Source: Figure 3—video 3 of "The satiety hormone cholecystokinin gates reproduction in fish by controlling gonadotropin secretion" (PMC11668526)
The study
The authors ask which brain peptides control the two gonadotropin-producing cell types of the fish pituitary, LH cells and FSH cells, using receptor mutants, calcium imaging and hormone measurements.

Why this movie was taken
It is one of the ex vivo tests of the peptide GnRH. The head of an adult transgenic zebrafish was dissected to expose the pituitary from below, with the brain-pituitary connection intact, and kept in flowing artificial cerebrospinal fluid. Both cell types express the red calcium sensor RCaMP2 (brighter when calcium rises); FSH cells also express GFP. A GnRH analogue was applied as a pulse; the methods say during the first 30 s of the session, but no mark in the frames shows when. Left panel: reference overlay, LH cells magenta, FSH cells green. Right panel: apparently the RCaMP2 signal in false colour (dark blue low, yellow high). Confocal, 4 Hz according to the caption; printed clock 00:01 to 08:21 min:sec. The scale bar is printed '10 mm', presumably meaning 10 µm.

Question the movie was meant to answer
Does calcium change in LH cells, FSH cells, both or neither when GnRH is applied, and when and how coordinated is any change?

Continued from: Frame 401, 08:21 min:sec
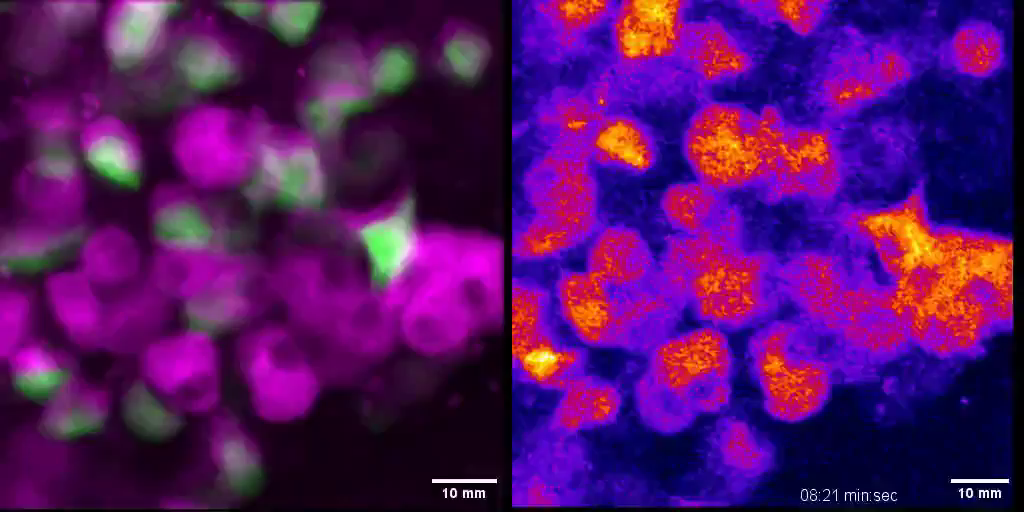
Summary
The fish pituitary divides its two gonadotropins between LH and FSH cells, so a brain peptide can drive one type without the other. GnRH receptors typically raise calcium through Gq, IP3 and stored calcium, often with calcium entry, and this rise triggers hormone exocytosis. At 1 s LH cells showed low to moderate RCaMP2 signal. Small areas at the field border rose from about 25 s, and three LH cells near the tissue edge from 36 to 37 s. Neighbours joined one by one, far-side cells from about 60 s, and the two deep LH cells by about 100 s. Recruitment swept inward at roughly 0.7 µm/s, taking the scale bar as 10 µm. These staggered onsets merged into a plateau shared by LH cells at 151 s. Calcium then declined unevenly: most cells lost half their rise between about 220 and 350 s, with no second wave or shared oscillation, and most kept roughly a quarter to a third of it at 501 s. Most GFP-marked FSH cells stayed flat, but a few areas with strong or weak GFP rose alone, one at about 90 s and others between about 130 and 240 s. Secretion was not measured.

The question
Calcium rose strongly and together in LH cells, but not as a group in FSH cells. The frames at 1, 52 and 151 s show this best: LH cells go from low to high while most GFP-marked neighbours, including the free side of the tapered FSH cell, barely change. Onsets ran from about 25 to 86 s, so coordination came from an orderly spread and overlapping sustained responses, not simultaneous starts. The frames at 329 and 501 s show the slow, incomplete recovery. The movie answers clearly which cells responded and when. It has no pulse mark or vehicle control, but another recording of this study goes from about six quiet minutes to a wave about half a minute into its GnRH session, which supports GnRH as the cause. In that preparation many GFP-marked cells rise with the LH cells, and in the cholecystokinin recording FSH cells brighten while GFP-negative tissue stays flat. FSH cells can therefore respond in such preparations, but their response to GnRH seems to vary.

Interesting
First, recruitment ran from the tissue edge inward, with some touching neighbours lagging by tens of seconds. This could reflect peptide penetration, differing sensitivity or messenger passage through gap junctions. In tilapia, gap-junction blockers nearly abolished GnRH-evoked LH release and spared FSH release (PMC4815020), so coupling is a serious candidate. I am confident of the order but not the cause. Tracking a fluorescent tracer in the bath, blocking gap junctions, or stimulating one LH cell by uncaging IP3 would separate these.

Second, LH calcium apparently outlasted the pulse by minutes, whereas in the other GnRH recording the mean LH rise halved within about 20 s of its peak. Lingering peptide, continued receptor signalling or calcium entry could each sustain it, and peptide washout may differ between preparations. Bleaching is a poor explanation for the later fall, because steady FSH cells kept their brightness to the end. Adding a receptor antagonist, removing external calcium or blocking L-type channels during the plateau would test these.

Third, the few FSH-marked rises were brief or small and out of step with each other. Isolated FSH transients also occur in this study's recording without peptide, so spontaneous activity is my preferred explanation, with moderate confidence; weak GFP and overlapping LH tissue leave some identities open. Several FSH cells were also bright from the start, so sensor saturation could hide a rise. Repeating the pulse in the same gland with a vehicle control, then cholecystokinin and potassium, would test both.

